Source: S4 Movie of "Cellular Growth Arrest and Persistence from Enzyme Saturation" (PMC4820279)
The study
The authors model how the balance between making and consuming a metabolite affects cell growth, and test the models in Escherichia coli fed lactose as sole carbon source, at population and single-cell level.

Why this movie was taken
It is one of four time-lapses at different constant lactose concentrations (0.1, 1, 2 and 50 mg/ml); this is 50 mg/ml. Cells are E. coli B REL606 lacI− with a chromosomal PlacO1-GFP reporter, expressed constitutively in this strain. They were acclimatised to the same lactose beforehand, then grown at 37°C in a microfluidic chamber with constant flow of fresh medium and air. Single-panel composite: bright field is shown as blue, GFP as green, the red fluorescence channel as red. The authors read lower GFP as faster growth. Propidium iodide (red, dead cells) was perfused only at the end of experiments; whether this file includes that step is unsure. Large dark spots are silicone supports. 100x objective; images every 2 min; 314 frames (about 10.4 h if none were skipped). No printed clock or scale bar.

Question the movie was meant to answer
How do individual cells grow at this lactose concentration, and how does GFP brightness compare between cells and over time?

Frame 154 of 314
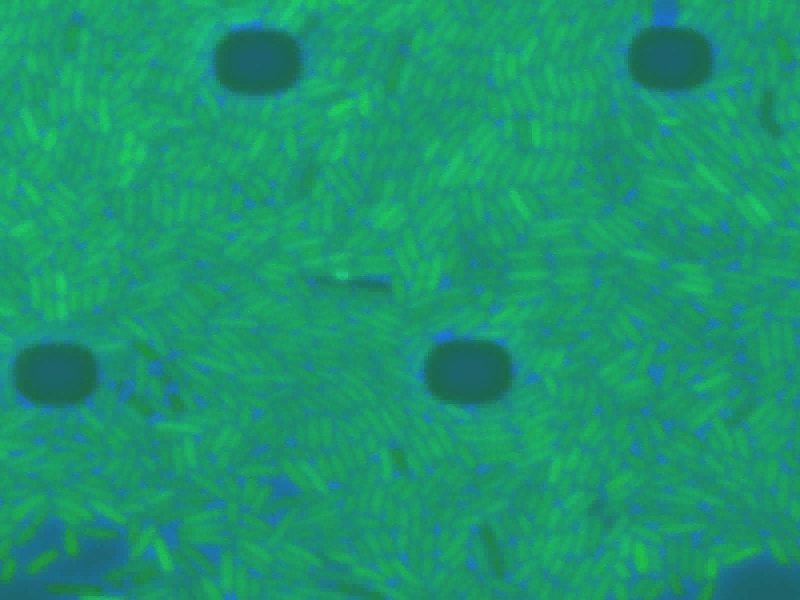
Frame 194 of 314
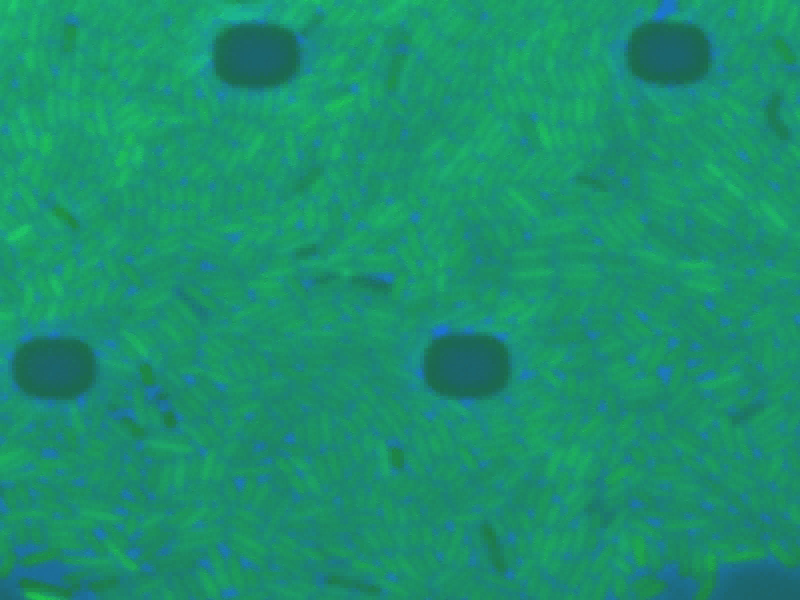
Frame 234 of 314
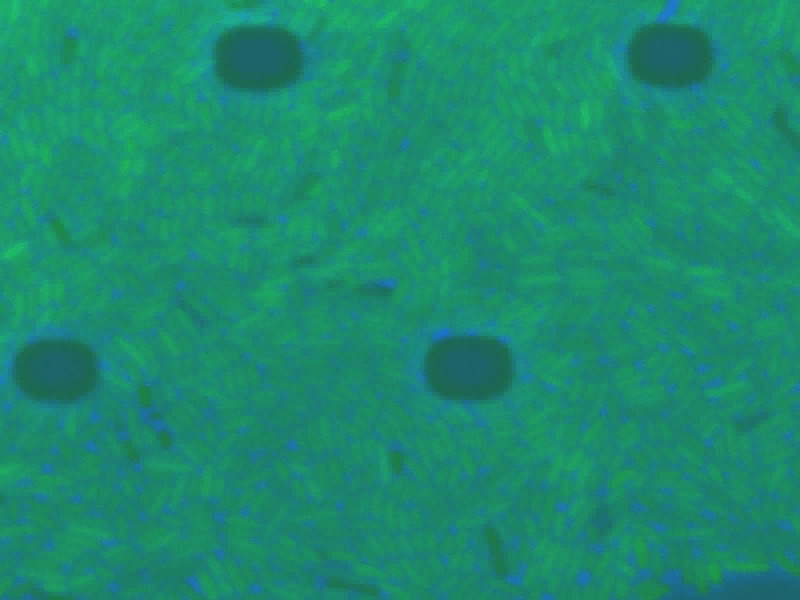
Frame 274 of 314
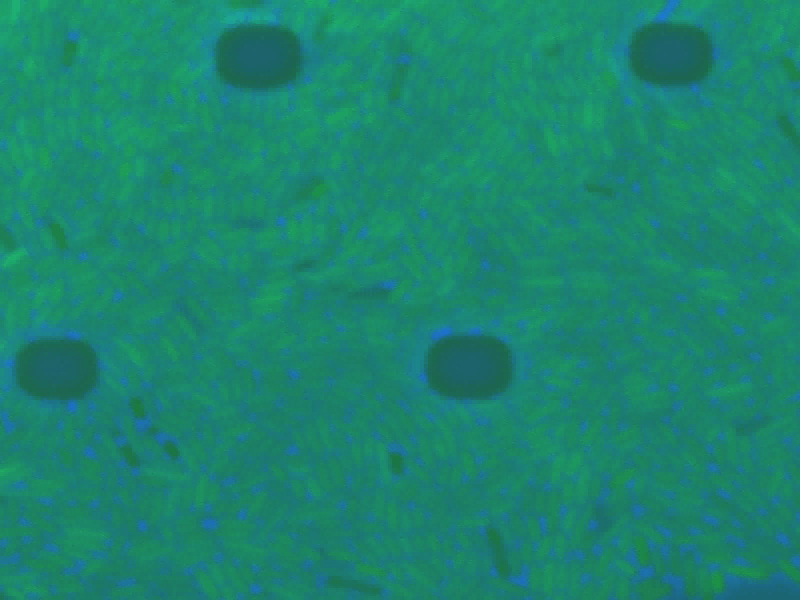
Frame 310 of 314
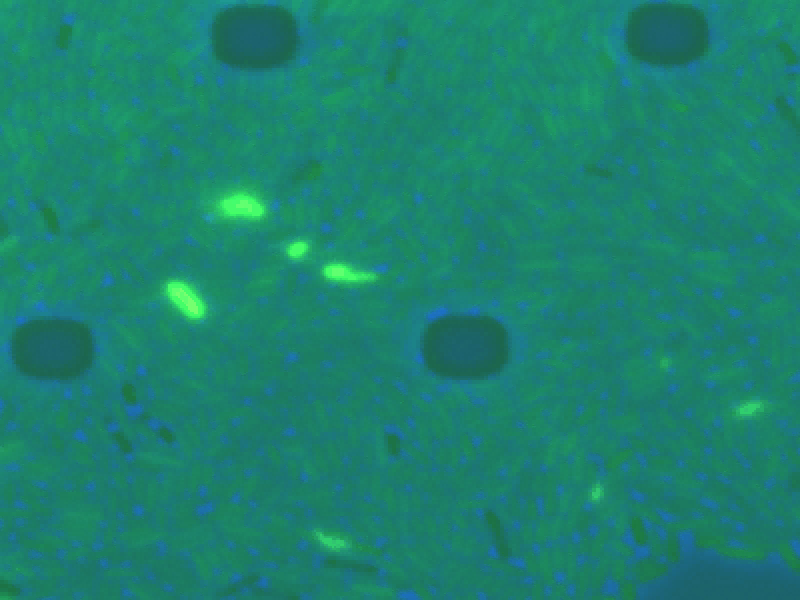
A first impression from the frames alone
Two optical classes of GFP-poor rod, and the class seems to predict propidium iodide staining. Seen in frames: the low-signal rods are not alike. Those beside the left support, the one near the left edge and at least one in the lower middle are dark in the bright-field channel as well, and short or compact. The rod near the left support and the rod above and left of the failed bright cell lost mainly GFP and kept near-normal bright-field intensity. In the close-up, both GFP-only rods stain strongly at the end, while the optically dark ones stay unstained although they sit in the same area. Inference: the dark class may not be leaky. It could be condensed, plasmolysed or dormant cells with intact membranes, DNA-free ghosts, or rods lying at another height. The GFP-only class would be permeabilised but still hold nucleic acid. The earlier notes treated dark rods as one category with mixed staining; bright-field appearance could explain the mix better than age. Confidence is moderate, because the three channels are merged and the number of rods is small.

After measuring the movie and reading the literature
Dark rods stay unstained; lysed-looking rods stain
In one movie of a packed bacterial sheet on high lactose, all 16 rods or regions that looked dark in bright field stayed free of the death dye during 16-18 minutes of filming, while 7 of the 8 measurable stained cells had lost their green protein and looked ordinary in bright field or only slightly dark.

First, what could not be tested: the cause. The file is a merged, compressed composite with one dye, no focus stack and only 16-18 minutes of exposure. I also did not count how many dark, GFP-holding rods later fail.

What is seen in this movie: 0 of 16 regions dark in bright field stained, while 7 of 8 stained cells inside the frame had clearly lost GFP without strong darkness. The darkest stained cell was the weakest and among the latest. This supports the first reader's split here, from a small sample with thresholds set after looking.

The description needs correcting. Bright-field darkness and GFP loss are different things: 6 of the 16 dark regions had ordinary or high GFP. Beside the left support, one named dark rod kept GFP for most of the film and the dark patch in green next to it is a gap. The dark class also includes a very long rod.

The time course suggests that the two looks are partly stages. Of five stained sites tracked back, three were dark in bright field while holding normal or high GFP and then lost both within about 2-6 frames; one lost GFP without having been dark; one showed no event. Breaking open, with escape of soluble protein and loss of optical contrast while nucleic acid remains, would explain the three. That cause is inferred. The identity of each cell from event to stain rests on tracking and eye in a moving sheet.

This does not explain the 10 dark regions that were already GFP-poor and unstained. They could be condensed or dormant, simply dim, bordered by medium, at another height, or late stainers. A dark rod near the open edge with GFP in the normal range was also unstained, so geometry is a serious rival, and several stained cells were still brightening at the end.

Repeat is partial. In S1-S3, 12 of 13 stained cells were near-normal in bright field, but only 8 of 13 were clearly GFP-poor. S1 has a stained dark rod with GFP; S3 has an unstained GFP-poor patch of normal look; and the one S3 dark rod that might be GFP-poor is so by only about 1 sd.

The source passages and Fig 3 count or show stained cells but do not sort them this way; Fig 3C may contain a dark rod near stain. Krämer 2016 already separates lysed from intact bacteria by look and dye, though its pale lysed cells were dye-negative. I score this as a new case of a known kind, of modest interest.

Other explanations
1. Geometry or focus as the main cause (about 27%). For: several dark rods have bright gaps beside them; a dark rod near the open edge, (635,524), has GFP within the normal range and no stain; stage drift late in the film; S3 has dark rods with normal GFP, unstained. Against: darkness vanishes with GFP in 3 of 5 tracked sites; (494,526) stays dark for over 200 frames. Not excluded, no focus stack.
2. Late staining (about 12%). For: stained cells came on at different times and several were still rising at the end; exposure was 16-18 min. Against: all 16 dark regions rise 3 levels or less.
3. DNA-free ghosts for the dark class (about 8%; higher for d3 and d8, whose GFP fell at about frames 66-120 and 152-162). Against: p1 lost GFP at about frame 122 and still stained; after GFP loss p1, p2 and p4 became less dark; lysed cells in Krämer et al. are pale.
4. Composite or codec artefact as the whole story (about 3%). For: colour mixing can make a dark rod seem slightly GFP-poor, which matters for the weakest GFP values. Against: pre-dye frames avoid dye glare, and the GFP steps are large.

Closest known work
PMC5007472 (Krämer 2016; passages opened), nearest: PI perfusion in microfluidics separates lysed, non-fluorescent, phase-pale cells from non-lytic PI+ cells and PI-negative tolerant cells. Same: optical look plus dye separates kinds of death in single bacteria. Differs: antibiotics or toxin, mainly C. glutamicum, and its pale lysed cells are PI-negative, whereas the optically plain cells here are PI-positive. Left as new: a count of the BF/PI split on lactose, and joint loss of GFP and darkness in three cells before staining.
PMC8406143 (Dewachter 2021; passages opened): phase-bright aggregates in dormant E. coli; foci, not whole dark rods.
PMC6482146 (not opened; abstract): PI misreads viability in adherent E. coli.
PMC4820279: source, passages opened.

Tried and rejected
Whole-sheet registration ran out of memory; replaced by support-based registration (a check failed for lack of its input). Fine-scale GFP threshold caught gaps and half of the stained cells and missed the dark rods. Backward tracking drifted onto neighbours for several rods, so early traces are not used; image strips and fixed masks were used. The d3 sudden darkening at frames 64-66 coincides with a rearrangement of neighbours and is not claimed. BF inside stained cells after dye is not used, because glare flattens blue. Searches without a direct match: checks.

